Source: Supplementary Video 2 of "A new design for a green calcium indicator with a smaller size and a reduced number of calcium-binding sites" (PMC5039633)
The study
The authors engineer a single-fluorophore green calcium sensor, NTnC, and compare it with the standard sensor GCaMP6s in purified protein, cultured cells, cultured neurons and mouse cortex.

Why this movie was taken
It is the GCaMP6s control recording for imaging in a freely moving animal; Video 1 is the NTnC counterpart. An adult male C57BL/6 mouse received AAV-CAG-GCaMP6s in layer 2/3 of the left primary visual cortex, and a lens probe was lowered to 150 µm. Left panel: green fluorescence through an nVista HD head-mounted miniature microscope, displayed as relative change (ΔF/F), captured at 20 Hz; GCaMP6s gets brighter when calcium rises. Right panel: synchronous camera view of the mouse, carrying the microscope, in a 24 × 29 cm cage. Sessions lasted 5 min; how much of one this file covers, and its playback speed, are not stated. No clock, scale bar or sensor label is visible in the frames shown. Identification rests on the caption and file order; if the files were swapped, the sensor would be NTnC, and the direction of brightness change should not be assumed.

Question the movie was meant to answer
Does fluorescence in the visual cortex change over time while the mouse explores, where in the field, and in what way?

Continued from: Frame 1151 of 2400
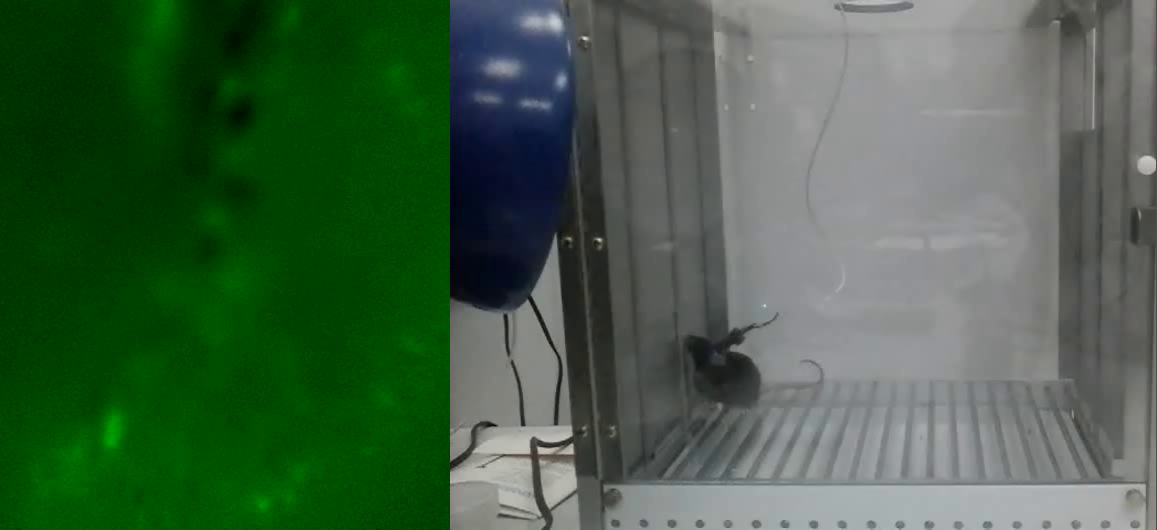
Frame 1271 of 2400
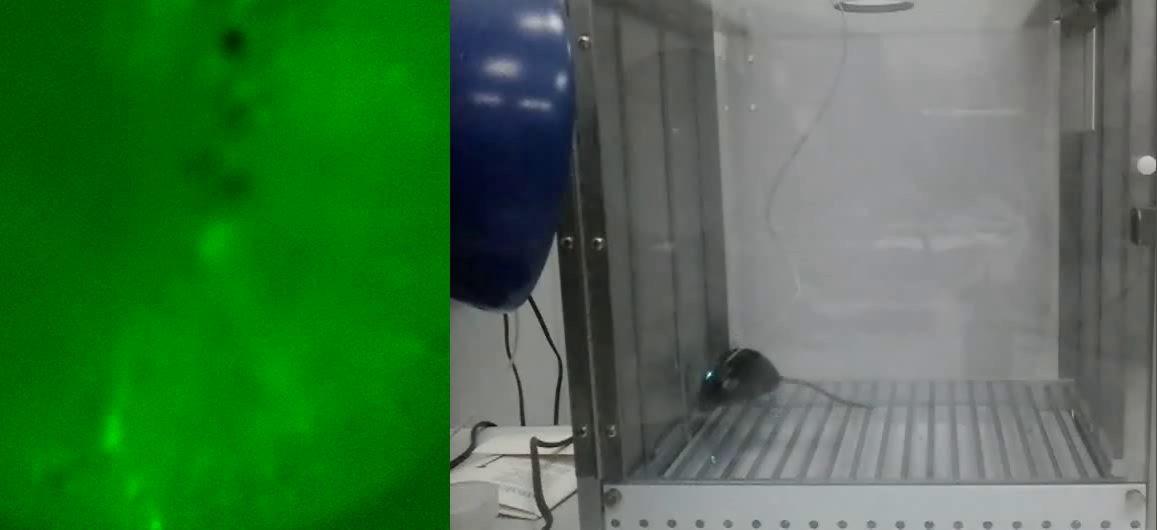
Layer 2/3 of the visual cortex builds a strong shared calcium rise in steps, largest just after the mouse comes down from the last of three rears. The first full rear, against the side wall, brings no lasting rise, and the glow climbs modestly after the animal sits back. During the second wall rear it falls by more than a quarter, reaching its lowest as the animal comes down. It then rises steeply as the mouse turns away from the wall and rears a third time, eases at full height, and jumps, over most of the field, once the head is low beside the wall. Rearing alone therefore does not predict the glow, while the turns and the last descent fit added visual motion, motor input or arousal; a delayed response to each rear is also possible.

Local signals follow different courses. The narrow marginal spot weakens while a neighbour flares before the second rear and again in the third, then rebrightens late, consistent with separate bursts in different cells. A soma-sized mid-field spot emerges after the first rear, persists through the dip and ends brightest. Tissue or focus shift may explain its appearance, since nearby gaps rearrange then, but they later hold nearly steady, so its final brightening is more probably calcium, partly from the shared glow.

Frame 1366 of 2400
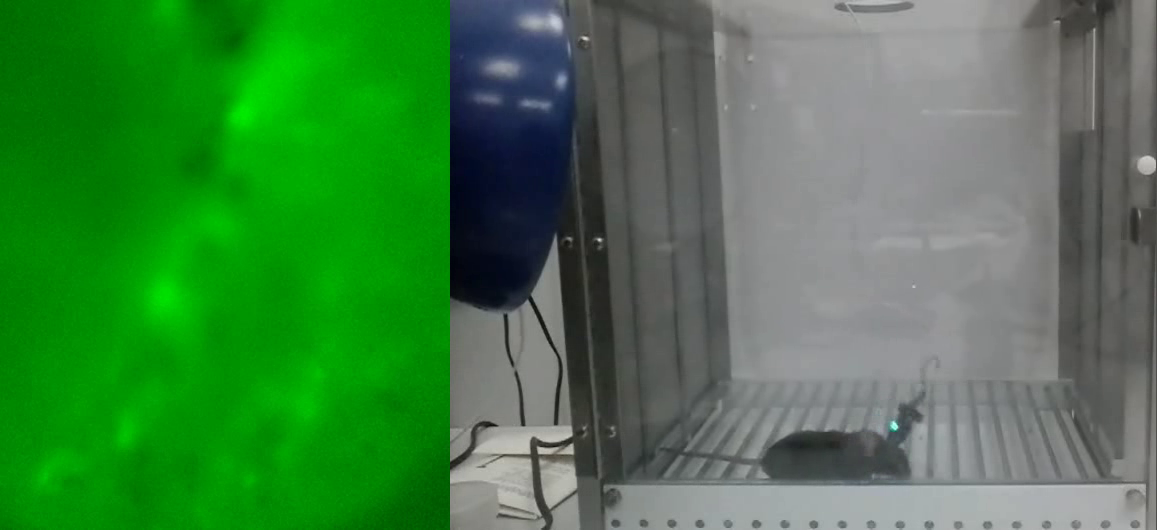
Layer 2/3 of the visual cortex goes through a shallow dip and then another shared calcium rise, this time with several local flares. The glow falls by only about a tenth while the mouse moves along the side wall, starts recovering as it turns in the near corner, mainly on one side of the field, jumps as it leaves the corner, and is highest as it stretches along the front of the cage. The changing view, motor input or arousal could drive this recovery, but the fall during movement again argues against locomotion alone.

The mid-field spot fades with the glow, almost disappears in the corner, then flares during the walk out. As it weakens, a neighbouring soma-sized spot and another beside the upper gap become brightest, consistent with successive bursts in different cells. Small marginal spots also return. However, the large upper gap and one of the paired gaps fade as these spots appear, so tissue or focus shift may contribute to the late flares, and the spots cannot be securely assigned to single neurons.

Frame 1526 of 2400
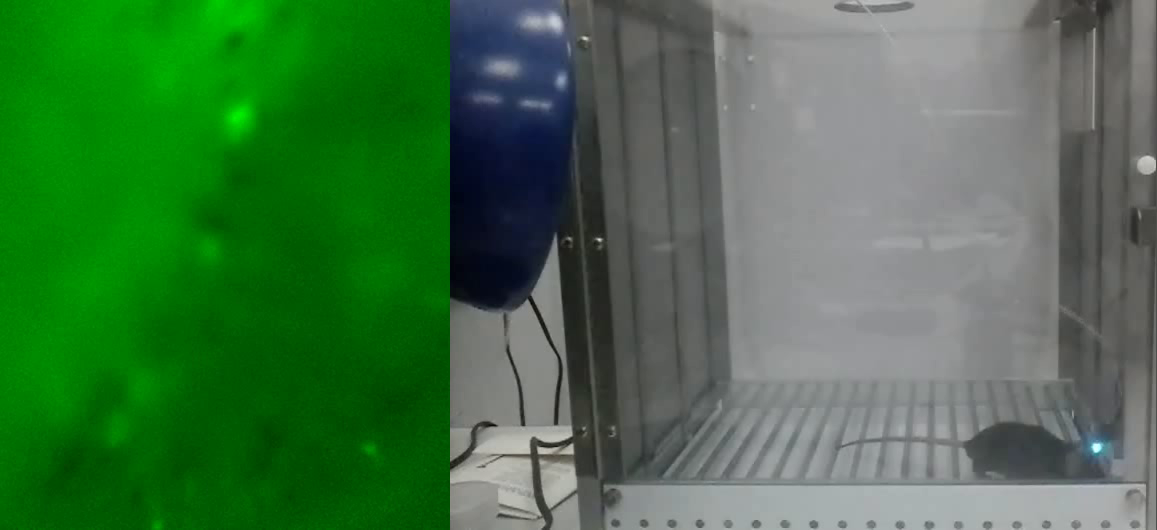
Layer 2/3 of the visual cortex redistributes its shared calcium signal, then quiets on one side. The glow stays high as the mouse reaches the side wall, but its balance shifts: the side that was dimmer brightens while the other weakens. It dips by about a sixth while the head is pushed low into the corner and returns abruptly as the animal lifts its head against the wall, a cycle that fits a changing view, motor input or brief arousal. Once the head is lowered again and kept there, the weaker side falls steeply and the other declines less. Waning visual or motor drive to some cells and their neuropil fits the fall, but opposite changes across the field also fit a tilt or focus shift as the head moves.

Local signals keep their own order. The mid-field spot fades early while the one beside the upper gap flares broadly, then stays bright and compact until late. A soma-sized spot near the paired gaps emerges with the head movement and outlasts the falling glow before fading, consistent with a burst in one cell. A small marginal spot appears last. Gaps also reappear and sharpen, so refocusing may contribute to these new spots.

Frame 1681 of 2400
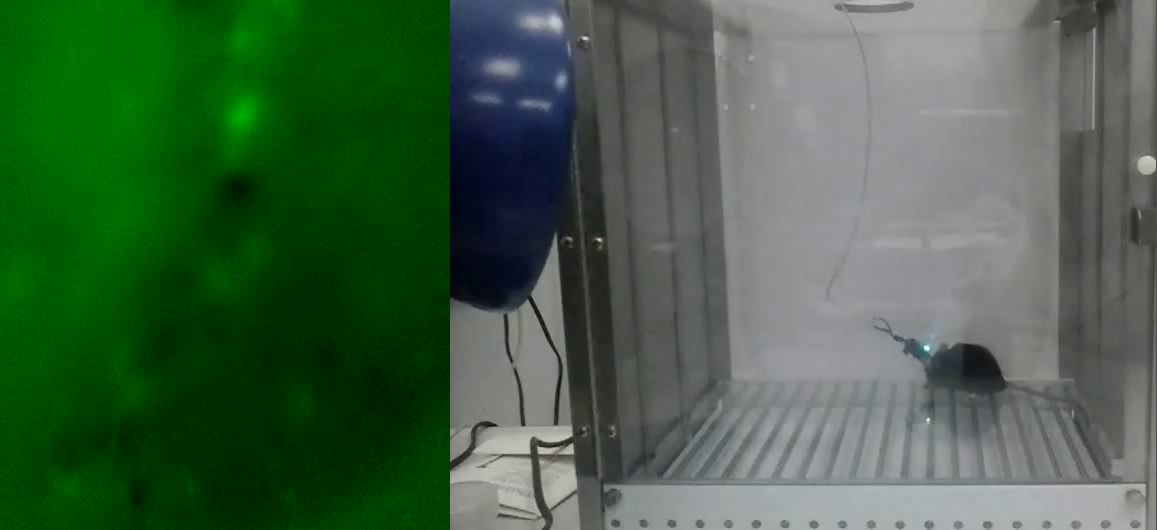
Layer 2/3 of the visual cortex goes through a double shared calcium rise and a partial rebound, then ends dim mainly on one side. The glow rises while the mouse is still in the corner with its head coming up, eases, and peaks across nearly the whole field as it turns away. It then falls by about two fifths as the animal moves to the back of the cage and pauses. A rebound of about a fifth follows as it swings round along the back wall, before the glow sinks again while it holds its head up and barely moves. Both turns therefore accompany rises, which fits brief arousal, motor input or changing visual input at reorientation, with calcium clearance outpacing entry during the pauses.

A mid-field patch and several soma-sized spots brighten with the peak, but the patch disappears first, while a narrow marginal spot outlasts it, consistent with separate bursts. The spot beside the upper gap dims, then strengthens against the falling glow, probably renewed firing in one or a few cells. Gaps blur and re-form, so a focus shift may contribute, especially to the faint pair of spots emerging last.

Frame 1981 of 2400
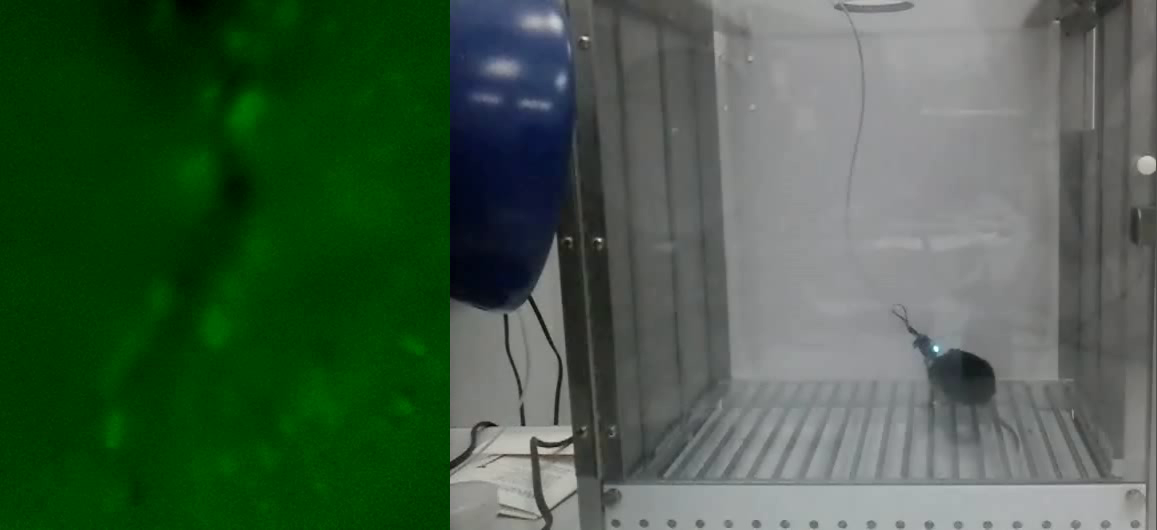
Layer 2/3 of the visual cortex goes through several shared calcium rises and falls, and one soma-sized spot bursts strongly at a low point. The glow sinks a little further while the mouse holds still, then jumps as it lowers its head and sets off along the back, with the dim side catching up. It declines after the animal turns at the side wall and faces the cage with its head raised, recovers during the walk across the front, and drops as the head goes into the opposite corner. A head lift there brings a partial return, the head-low pause that follows brings the lowest glow, and turning away to the back raises it again before it starts to fall. Setting off or reorienting thus often accompanies rises, and pauses accompany falls.

The strong mid-field flare starts while the shared glow is falling to that low, lies at the same place as the earlier burst against a dim field, and fades with a similar time course, so it is probably the same neuron or small group firing again. Before it, marginal spots flare at the side wall and again during the walk, then weaken at the corner as the spot beside the upper gap returns with a soft neighbouring patch. The dark band that links several gaps at the end could follow a blood vessel, but refocusing could expose it and its flanking spots.

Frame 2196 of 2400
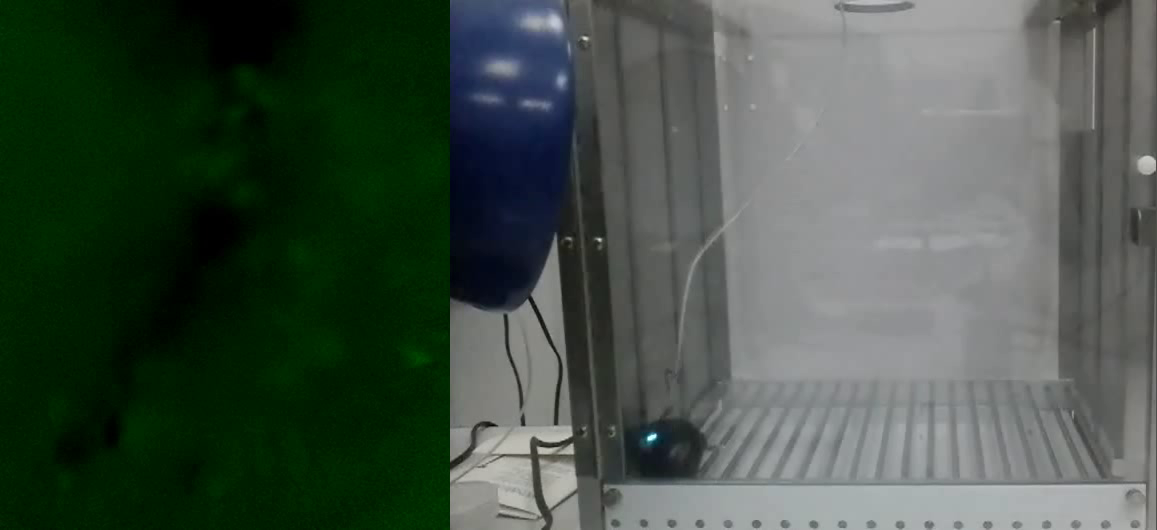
Layer 2/3 of the visual cortex goes through three shared calcium rises, separated by falls while the mouse pauses. The glow first drops as the animal stands at the back with its head up, recovers as it walks along the back wall, then sinks to its lowest here while it holds still against the side wall. It more than doubles as the mouse moves its head and begins to turn along that wall, eases, and reaches its highest point after arrival in the near corner. It then falls unevenly to another very dim state while the animal stays there. This pattern fits arousal, motor or visual drive that accompanies movement and wanes in stillness, with calcium clearance outpacing entry.

Local signals again come in sequence. A soma-sized spot flares during the walk and is gone at the wall. A marginal spot then flares with the turn, a neighbouring cluster joins it at the peak, and part of the cluster outlasts the falling glow, consistent with separate bursts. Only a small spot at another edge stands out at the end. The dark band widens, and the paired gaps sharpen as the marginal spots vanish, so blood absorption or refocusing may deepen this low.

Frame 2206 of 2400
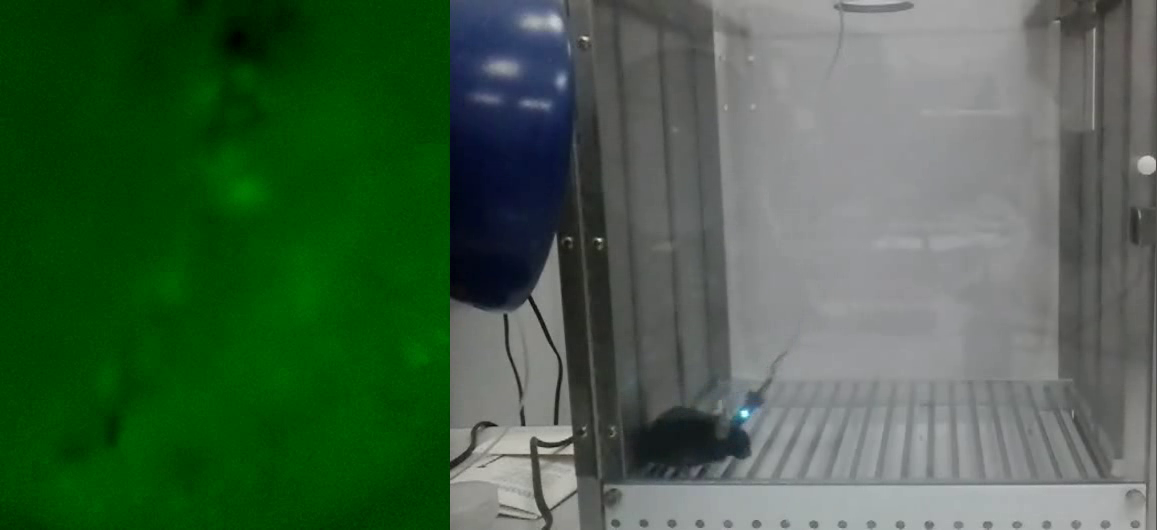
Layer 2/3 of the visual cortex leaves its low-calcium state abruptly, with a shared rise across nearly the whole field as the mouse turns out of the corner and stretches forward. Much of the rise is already present when the head has turned but the body is still gathered, and the glow builds further as the animal extends. Full locomotion is therefore not needed; the sweeping view, motor-related input or brief arousal could recruit many cells and their neuropil together.

One soma-sized spot below the upper gap strengthens with the rise and becomes the brightest, probably a neuron or small group bursting on top of the shared signal. A softer spot appears later along the former dark band, while the edge spot blurs into the brighter background. The band largely fills in, which weakens my vessel interpretation: much of it was probably dim tissue. However, the gap within it and one of the paired gaps also fade, so a focus shift during the head turn probably contributes.

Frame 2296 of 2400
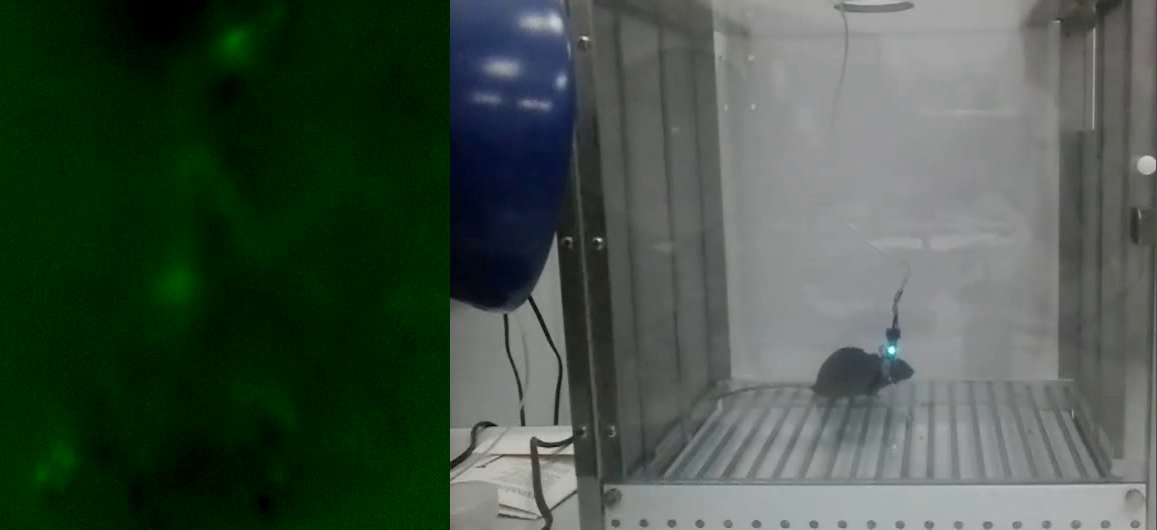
Layer 2/3 of the visual cortex lets its latest shared calcium rise decay in stages, reaching a very dim state with a few local signals left. The glow stays high as the mouse turns to face the back of the cage, eases as it swings round with its head up, then drops steeply as its walk out from the side wall slows to a stop. It levels off while the animal makes a few head movements and drops again once it is nearly motionless. Fading arousal, motor or visual drive as movement ends would fit, with calcium clearance outpacing entry.

Local signals separate in time. The spot below the upper gap fades during the first turn, a marginal cluster builds and outlasts the glow, and an edge spot flares briefly just before the steep fall. A soma-sized mid-field spot strengthens as its surroundings darken, so it is probably a neuron or small group still firing. The bright upper spot is less certain: it appears where a gap lay, so tissue or focus shift may have brought it into view.

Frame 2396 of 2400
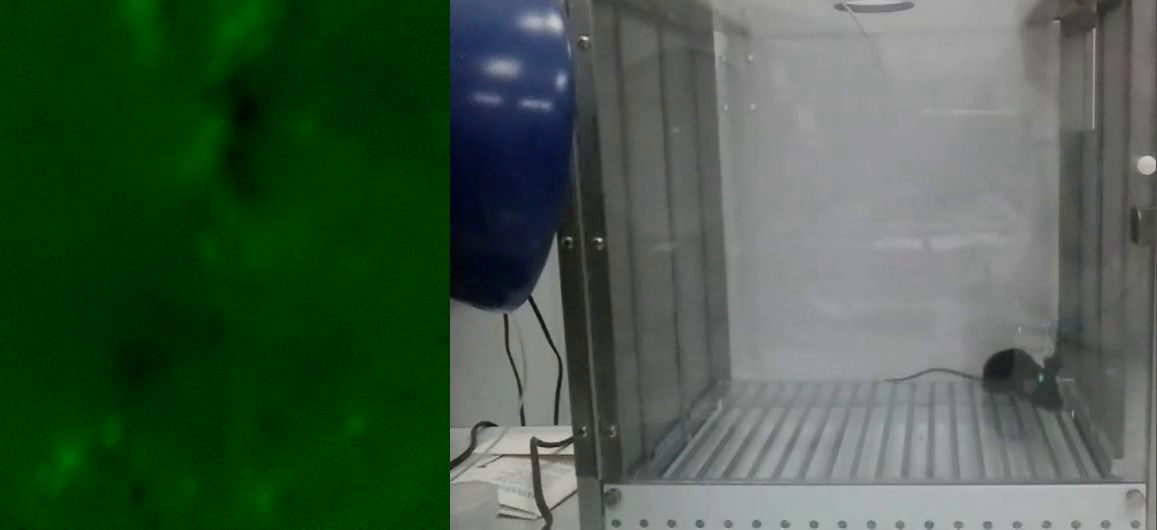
Layer 2/3 of the visual cortex leaves its dim state with another shared calcium rise, mostly present as the mouse lifts its head with its body almost in place. The glow eases while the head is held higher, recovers a little as the animal lowers it and sets off, dips as it reaches the side wall, and peaks as it turns there. It then falls unevenly. A changing view, motor input or brief arousal at reorientation and at setting off fits these rises, though neither drive was measured.

Local signals again take turns. The mid-field spot and an edge spot brighten with the head lift, but the edge spot fades out early in the walk, when several small marginal spots strengthen, consistent with bursts in separate cells. A soft patch beside the central gap appears at the wall. Late streaks at the upper margin are less certain, because the large upper gap disappears and a mid-field dark zone forms, suggesting refocusing. Overall, the recording supports shared and local fluctuations, with a loose rather than fixed link to movement.

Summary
Layer 2/3 neurons of the mouse visual cortex combine visual input with movement and arousal signals. Firing admits calcium, which should brighten GCaMP6s; clearance then dims it. Diffuse glow probably combines neuropil and out-of-focus cells, while compact spots may be somata.

Times are frame numbers because playback speed is unknown. The shared glow has a slow course: it peaks near 77, sinks almost to the display floor by 949, regains about 80% of its peak by 1405, then declines to about a quarter of it. On this ride some twenty faster rises. Many accompany head lifts, turns or setting off (565–581, 993–1009, 1625–1637, 1693–1705, 2065–2081, 2197–2205); a few come with little or no visible movement (521–541, 757–773). Falls favour stillness (493–509, 549–565, 933–949). Compact spots follow their own courses, and one mid-field place flares twice (1089–1125, 1937–1981). Tissue or focus shifts recur throughout.

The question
The movie answers partly. Fluorescence clearly changes as the mouse explores, both fieldwide and locally. The fieldwide form is a glow that rises and falls nearly everywhere together, sometimes more on one side (1681). Its changes are weakly but clearly tied to movement: the correlation is about 0.3, it appears in both halves of the file, and glow falls in 70% of steps in the quietest quarter against 42% in the most active. In the companion NTnC movie the relation is weaker and reversed, as expected for a sensor that dims with calcium. This supports the caption's sensor identity and a calcium origin for the fast glow; a shared artefact from motion or blood would more probably have the same sign in both. Rearing, turning or walking alone does not predict each rise. Local changes often rise and fade separately from the glow, consistent with cell bursts. Shifting gaps, clipping of the brightest and darkest frames, possible blood absorption and poor depth sectioning prevent secure assignment to single neurons.

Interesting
First, glow tends to rise with movement or just before it, and to fall about 8–16 frames after, yet it also rose and fell with only small head shifts (506–566). In other freely moving mice, V1 population calcium transients precede locomotion and correlate with head movements (PMC5383702), and pupil-linked neuromodulator activity fluctuates during stillness (PMC5105162). I am fairly confident of the coupling, less of the lead, since panel synchrony is unchecked. Pupil, whisker and head-motion recording, with repeats in darkness, would separate visual, motor and arousal drive. The slow swing is less secure: the NTnC movie also falls and recovers, without the reversed sign, and apparent green fluorescence can change through blood absorption alone (PMC12119086).

Second, one soma-sized spot flared twice at the same place, some 850 frames apart, each time as the glow fell, its contrast halving in about 16–20 frames. It probably reports one neuron or small group escaping the population's quiet state, with moderate to good confidence. Two-photon imaging with a neuron-specific sensor and simultaneous electrical recording would test this.

Third, the arrangement of spots and gaps is reversible: similar patterns return at 361–681, 821–1113 and partly 2237–2397, when the mouse faces the same way, and are replaced in between. Among dim frames, patterns match better for the same heading than for opposite headings, but there are exceptions, such as 1333–1565. Head direction or cable tension may tilt the focal plane; view-dependent activity is an alternative. Confidence is low to moderate. A calcium-insensitive red marker, head tracking and passive head rotation in darkness would separate them.

